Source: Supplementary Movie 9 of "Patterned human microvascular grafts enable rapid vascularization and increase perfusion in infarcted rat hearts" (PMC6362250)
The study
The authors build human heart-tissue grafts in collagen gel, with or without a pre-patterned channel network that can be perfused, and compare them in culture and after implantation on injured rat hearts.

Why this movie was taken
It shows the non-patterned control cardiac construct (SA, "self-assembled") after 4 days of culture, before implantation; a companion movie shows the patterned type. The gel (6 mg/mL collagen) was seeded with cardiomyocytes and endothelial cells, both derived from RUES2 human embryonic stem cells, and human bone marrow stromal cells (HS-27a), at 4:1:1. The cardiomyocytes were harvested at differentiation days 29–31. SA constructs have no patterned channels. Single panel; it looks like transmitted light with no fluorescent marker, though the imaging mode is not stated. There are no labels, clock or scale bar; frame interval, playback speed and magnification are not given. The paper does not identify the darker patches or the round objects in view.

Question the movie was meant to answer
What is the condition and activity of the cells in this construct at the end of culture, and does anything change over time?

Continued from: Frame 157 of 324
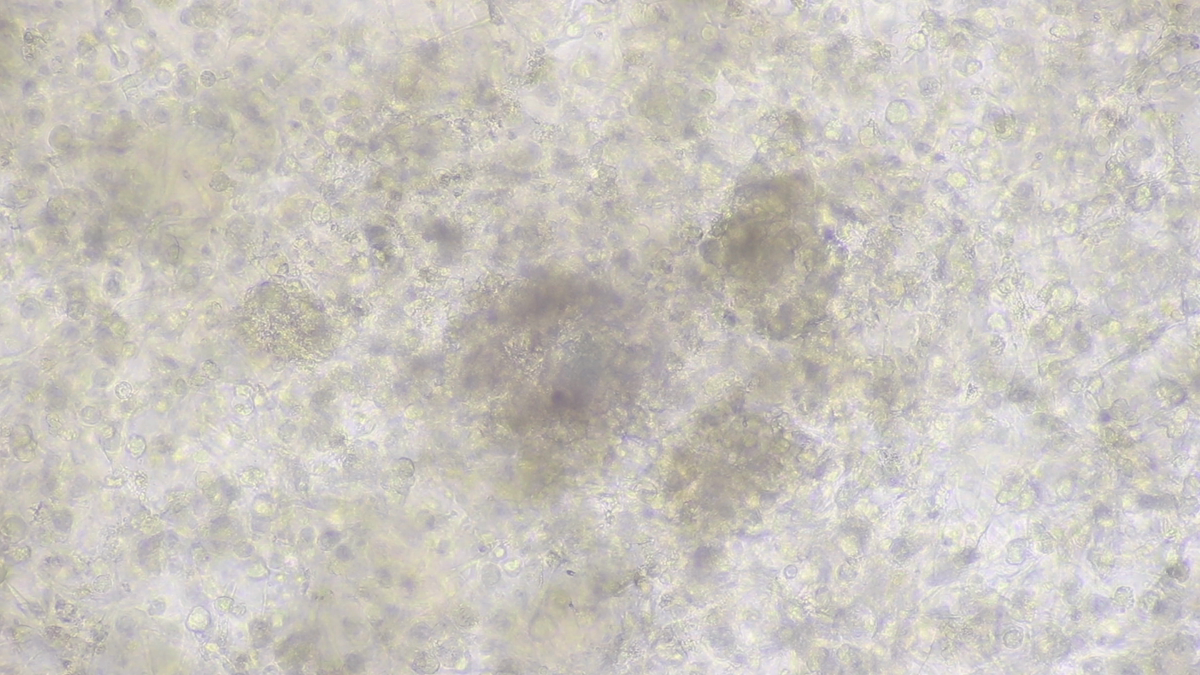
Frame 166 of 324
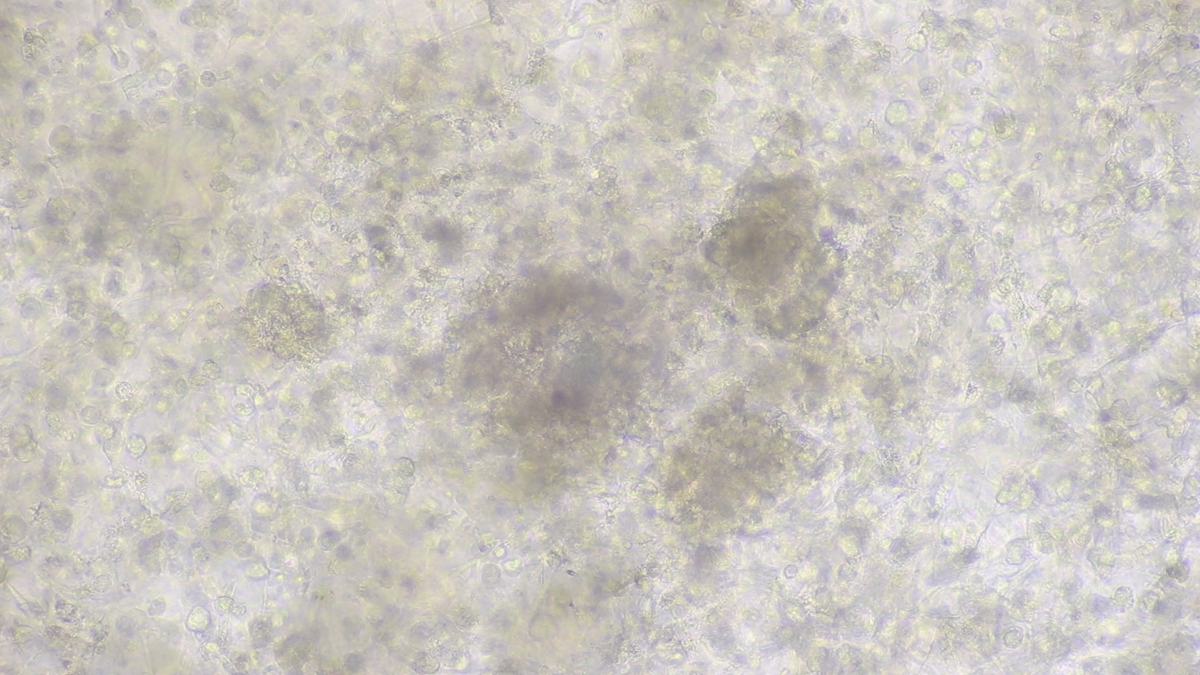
The upper cluster beats again after its missed cycle, following close behind the lower and set-apart clusters. The lower cluster is tightest near frame 162 and the set-apart cluster near frame 164; at frame 166 the lower one has begun to let go. The upper cluster starts about frame 160 and is close to its peak at frame 166, its core denser and its lobe facing the largest aggregate less distinct.

It begins about 5 frames after the lower cluster, compared with about 9 in the first two rounds, and 94 frames after its own last start. A shorter delay after a long rest is expected if the cells have recovered more fully and need less drive to reach threshold. It would also fit a self-paced cluster that was simply nearly ready.

The two faint patches below the largest aggregate contract with this round, having skipped the previous one. The largest aggregate is still at rest. Four populations are thus active over a few frames, but each begins at its own moment, so the link between them remains loose.

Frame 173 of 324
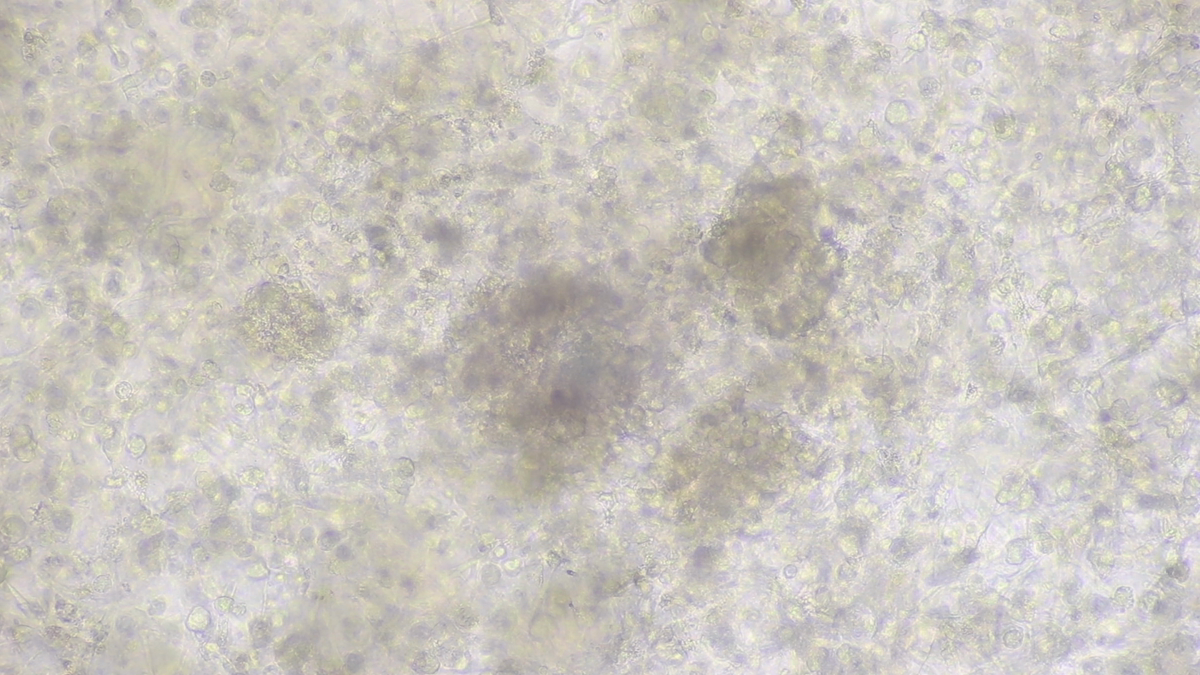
The contraction moves on to the largest aggregate as the lower and set-apart clusters finish relaxing. The lower cluster is back at rest by frame 173 and the set-apart cluster almost so. The upper cluster is tightest near frame 169 and has only begun to let go. The largest aggregate starts about frame 170 and is two thirds shortened at frame 173, drawing in the surrounding matrix.

The largest aggregate fires about 15 frames after the lower cluster, close to the delays of 12, 14 and 16 frames in earlier rounds, whether or not the upper cluster beats in between. The steadiest relation is therefore between the lower cluster and the largest aggregate. It could be slow conduction through a few bridging cells or a stretch response: the lower cluster pulls on the near margin of the aggregate during each beat, and pulled muscle cells can be triggered mechanically. Cardiac spheroids joined only by a moving surface can beat in step (PMC8313529), so the second is plausible.

The two faint patches below the largest aggregate are still contracted, again outlasting the clusters.

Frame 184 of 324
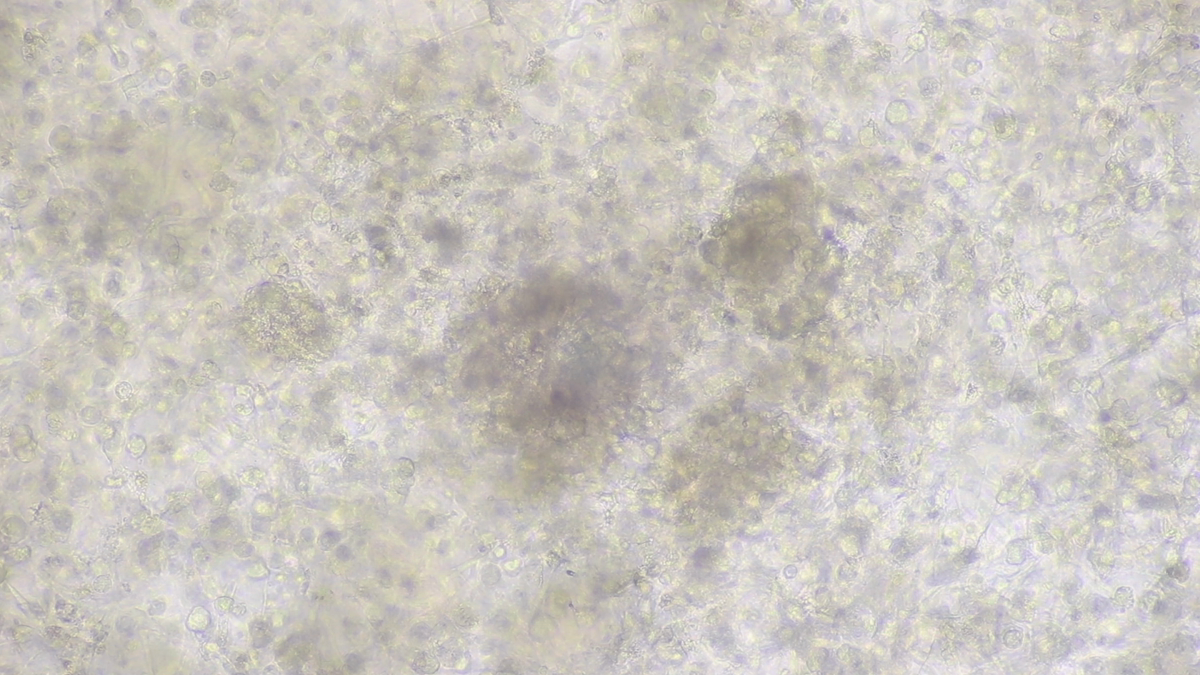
The largest aggregate goes through its fourth beat while the upper cluster relaxes. The upper cluster has returned to its resting shape by about frame 179. The largest aggregate is tightest near frame 178, with the nearby collagen and round cells drawn toward it, and is about half relaxed at frame 184. The lower and set-apart clusters stay at rest.

The largest aggregate has now contracted in every round, about 50 frames apart and with nearly the same amount of shortening each time. So steady a response makes a dying or inactive mass very unlikely, whatever its dark core contains. It also argues against progressive fatigue over this stretch of the movie.

The two faint patches below the largest aggregate also release late in this interval, after a contraction lasting almost 30 frames. Slow clearance of calcium in immature cells could prolong their beats, as could several cells shortening in turn, which the out-of-focus view would merge into one event. Neither can be separated here without calcium imaging.

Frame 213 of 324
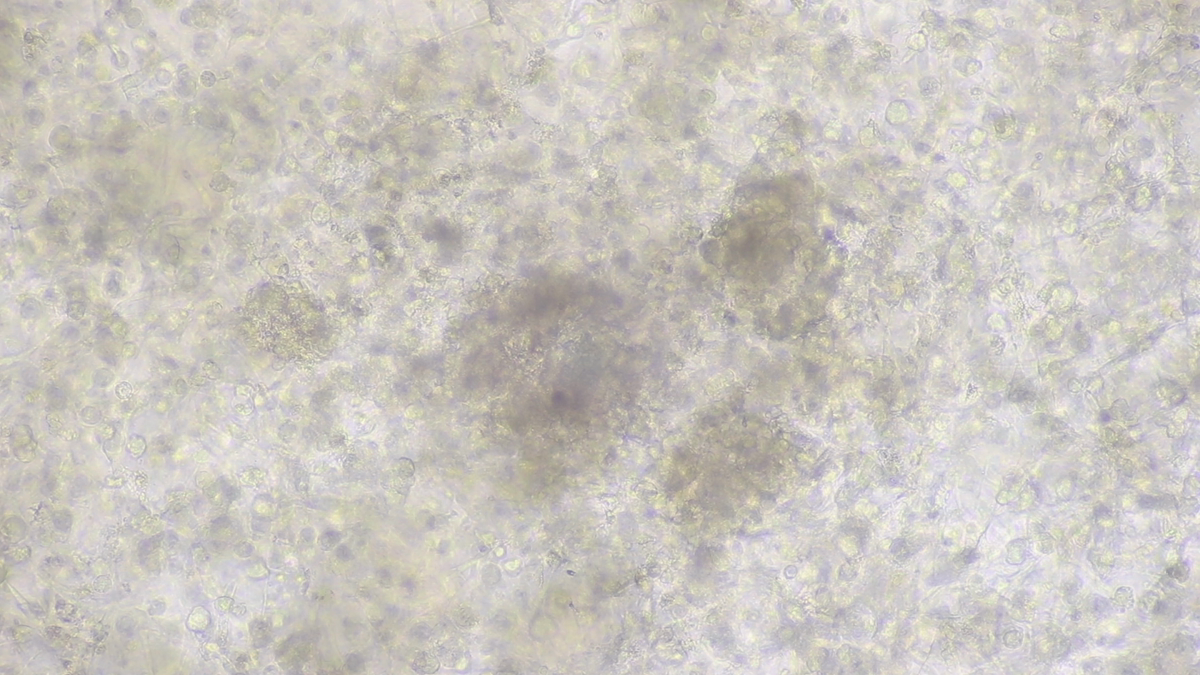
The lower cluster starts a fifth round and the set-apart cluster follows. The largest aggregate finishes relaxing by about frame 190, and the four clusters then rest for roughly 15 frames. The lower cluster begins to shorten about frame 206 and is at its tightest by frame 213. The set-apart cluster starts some four frames later and is a little past halfway. The upper cluster and the largest aggregate are still at rest, as expected from their longer delays.

The lower cluster's starts are now about 51, 48, 50 and 51 frames apart, so this is a regular rhythm. The set-apart cluster varies a little more, and its timing relative to the lower cluster has ranged from four frames ahead to four behind. That suits two self-paced clusters kept loosely in step better than a fixed path from one to the other, although variable conduction remains possible.

The two faint patches below the largest aggregate stay quiet this time. During the rest, two small sites far from the clusters contract and release alone, showing again that some cardiomyocytes have no visible link to the main rhythm.

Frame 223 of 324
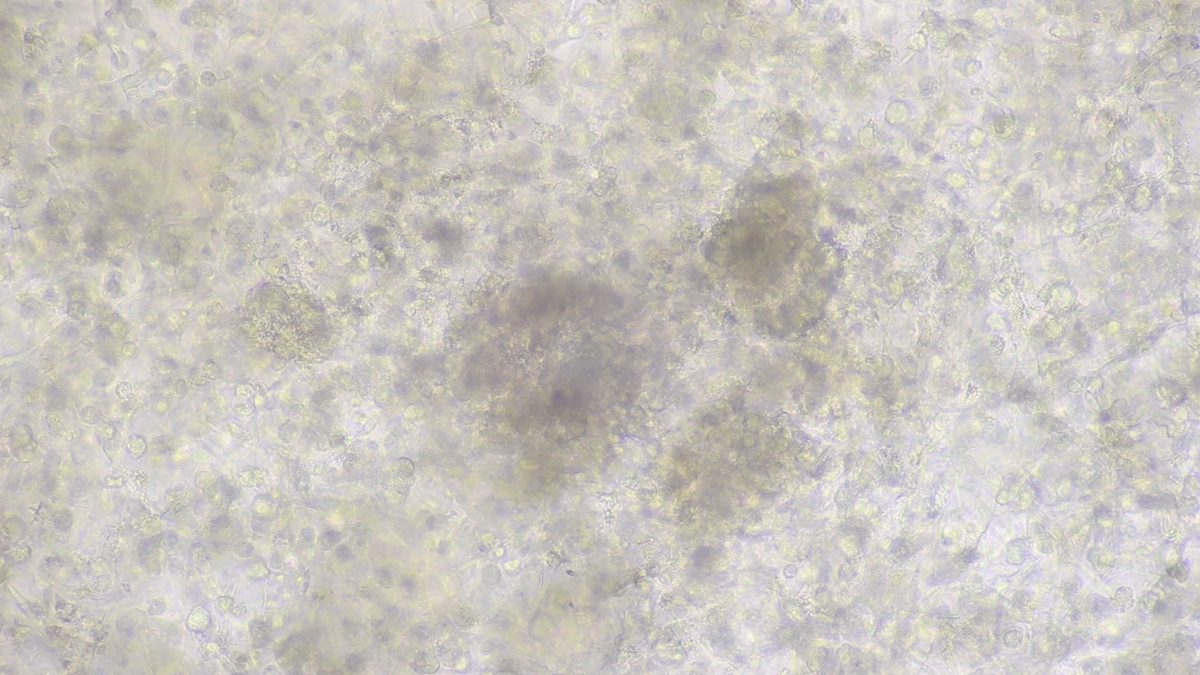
The beat passes to the upper cluster and then to the largest aggregate while the lower cluster relaxes. The lower cluster has almost recovered by frame 223, and the set-apart cluster, tightest near frame 218, is about half relaxed. The upper cluster starts near frame 215, about 9 frames after the lower one, and is at its peak at frame 223. The largest aggregate begins near frame 221 and is almost halfway into its shortening.

This is the familiar sequence, with the upper cluster back at its usual delay and the aggregate again about 15 frames behind the lower cluster. Repeated lags of this kind fit delayed transmission, electrical or mechanical, from the lower cluster to its two neighbours. Self-paced clusters pulled toward a common period could also settle into constant lags.

The delays are nearly as long as a contraction, so the neighbouring clusters pull at different times instead of adding their force. For a graft meant to pump with the host heart, such staggered shortening would waste much of the work its cells can do.

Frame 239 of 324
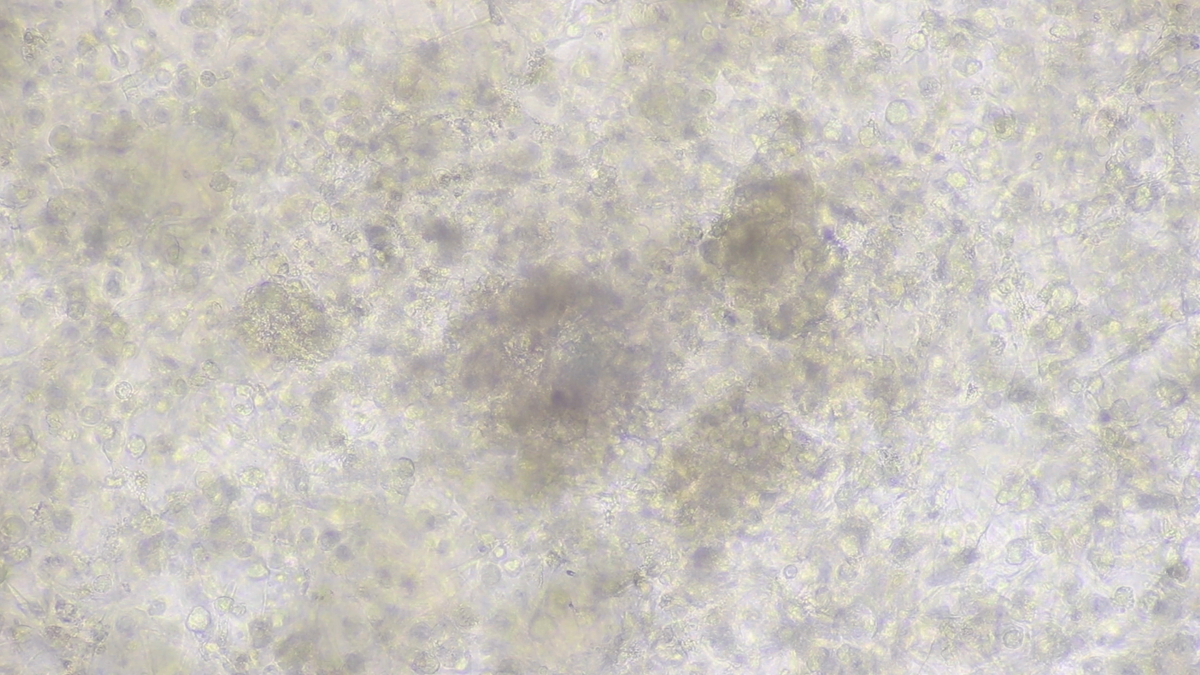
The largest aggregate completes most of its fifth beat while the upper cluster returns to rest. The upper cluster is half relaxed by about frame 230 and at rest by frame 233, with its lobe facing the largest aggregate rounded and distinct. That takes about as long as in its earlier beats, so its relaxation has not slowed. The largest aggregate is tightest near frame 229 and has largely let go by frame 239. As before, its pull draws in the neighbouring collagen and round cells.

The set-apart cluster has also finished relaxing, and the lower cluster stays at rest. From about frame 233 the faint patch beyond the set-apart cluster tightens, and it is near its peak at frame 239, about 122 frames after its last start. Its long interval and its timing between the clusters' beats make it an independent pacemaker.

Two small sites far from the clusters contract in the same period. The gel therefore holds a regular main rhythm near 50 frames in four clusters and slower, separate rhythms in scattered cells.

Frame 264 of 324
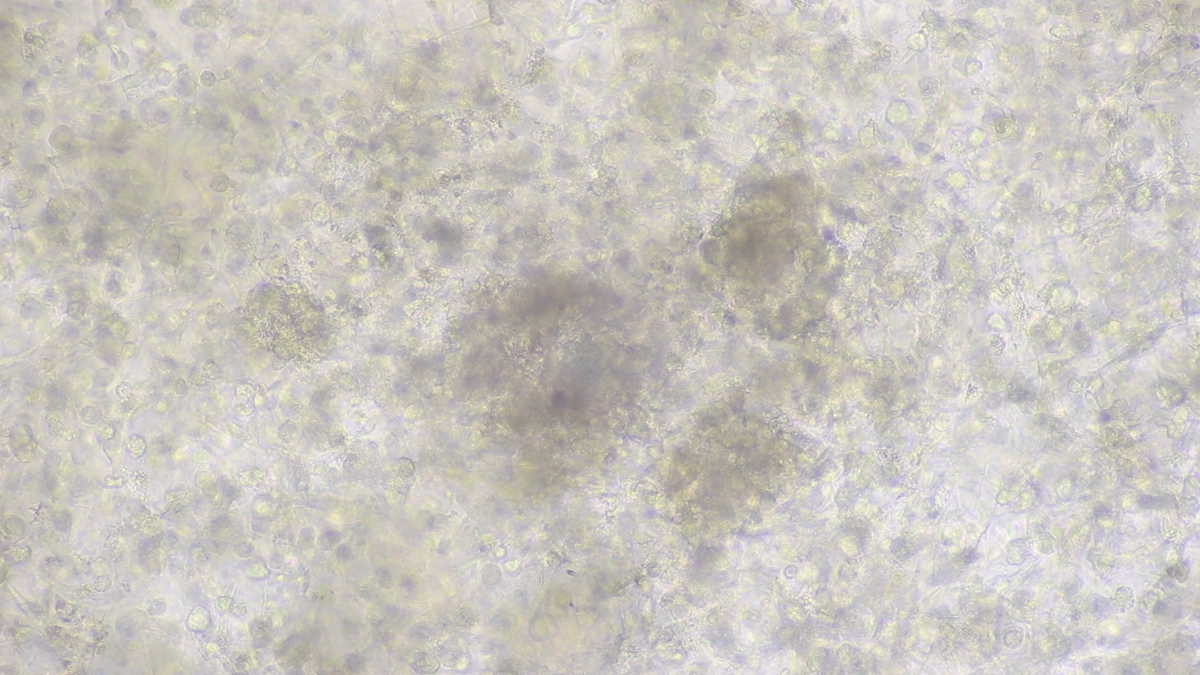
The lower and set-apart clusters begin a sixth round. The faint patch beyond the set-apart cluster relaxes by about frame 254, and the main clusters have been at rest since about frame 241. The lower cluster starts to shorten near frame 256 and is at its tightest by frame 264; the set-apart cluster starts two frames later and is almost there. The lower cluster's start comes about 50 frames after its last, so its pacemaker is running steadily. Going from rest to full shortening in about eight frames and staying local fits a calcium-triggered twitch, and is far too fast for cell migration or gel remodelling.

The two faint patches below the largest aggregate join this round and are about halfway into shortening. They have answered the second, fourth and sixth beats and skipped those between. A two-to-one response fits cells that recover too slowly, or are too weakly coupled, to follow every beat; an independent pacemaker of about twice the period would look the same.

The upper cluster and the largest aggregate are still relaxed. If the usual delays hold, the upper cluster should fire next.

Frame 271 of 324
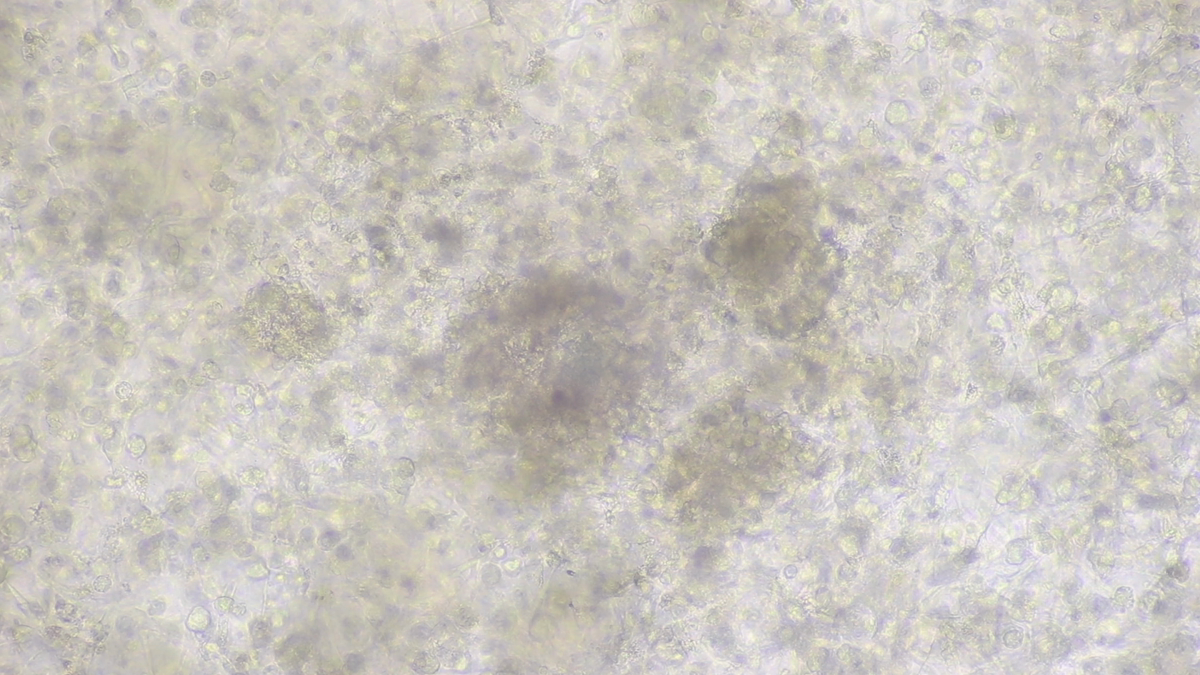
The upper cluster contracts on schedule as the lower cluster relaxes. It begins about frame 265, 9 frames after the lower cluster, and by frame 271 it is almost at its tightest, with a denser core and a less distinct lobe facing the largest aggregate. The lower cluster has recovered about three quarters of its resting shape, and the set-apart cluster, tightest near frame 266, is about half relaxed. The two faint patches below the largest aggregate are fully contracted.

The same 9-frame delay has appeared in three earlier rounds, with one shorter delay and one missed beat. That fits a weak connection from the lower to the upper cluster that usually succeeds, or two pacemakers held in step. The upper cluster cannot be merely recoiling, because its core and edges draw inward together and the change is as large as in its other beats.

The largest aggregate has not started. It should have begun by now if it followed the lower cluster by 12 to 16 frames, so its delay is longer in this round.

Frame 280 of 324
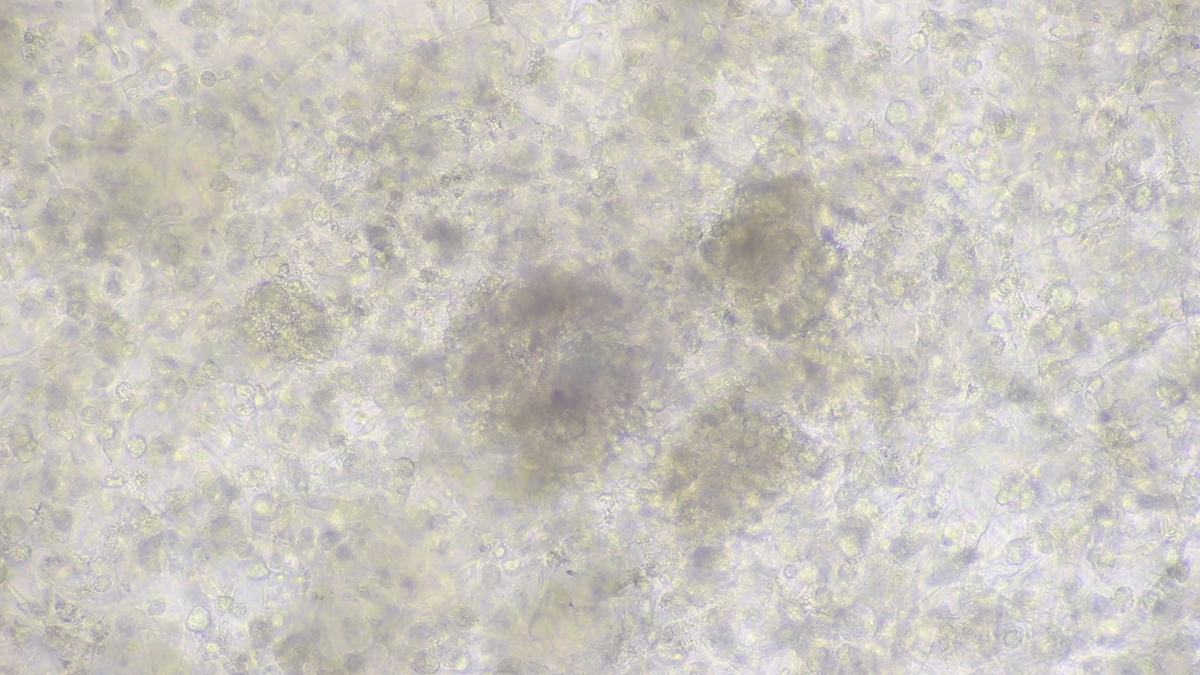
The largest aggregate now fires, late, while the upper cluster relaxes. The upper cluster is tightest near frame 274 and a little more than half recovered at frame 280, with the lobe facing the largest aggregate becoming distinct again. The largest aggregate starts about frame 277 and is two thirds shortened at frame 280. The lower and set-apart clusters are at rest, and the two faint patches below the aggregate are still contracted.

The aggregate began about 21 frames after the lower cluster, against 12 to 16 in every earlier round, and 56 frames after its own last start instead of about 50. One long delay with the same final shortening means timing changed, not strength. Conduction through a marginal bridge can vary in this way, and so can a pacemaker whose drift toward threshold was slower this time.

The lower cluster had finished relaxing before the aggregate began, so its pull cannot have acted just before the start. This weighs somewhat against a direct stretch trigger from the lower cluster. Its late start also lets the aggregate contract while the upper one is letting go, so their forces overlap less.

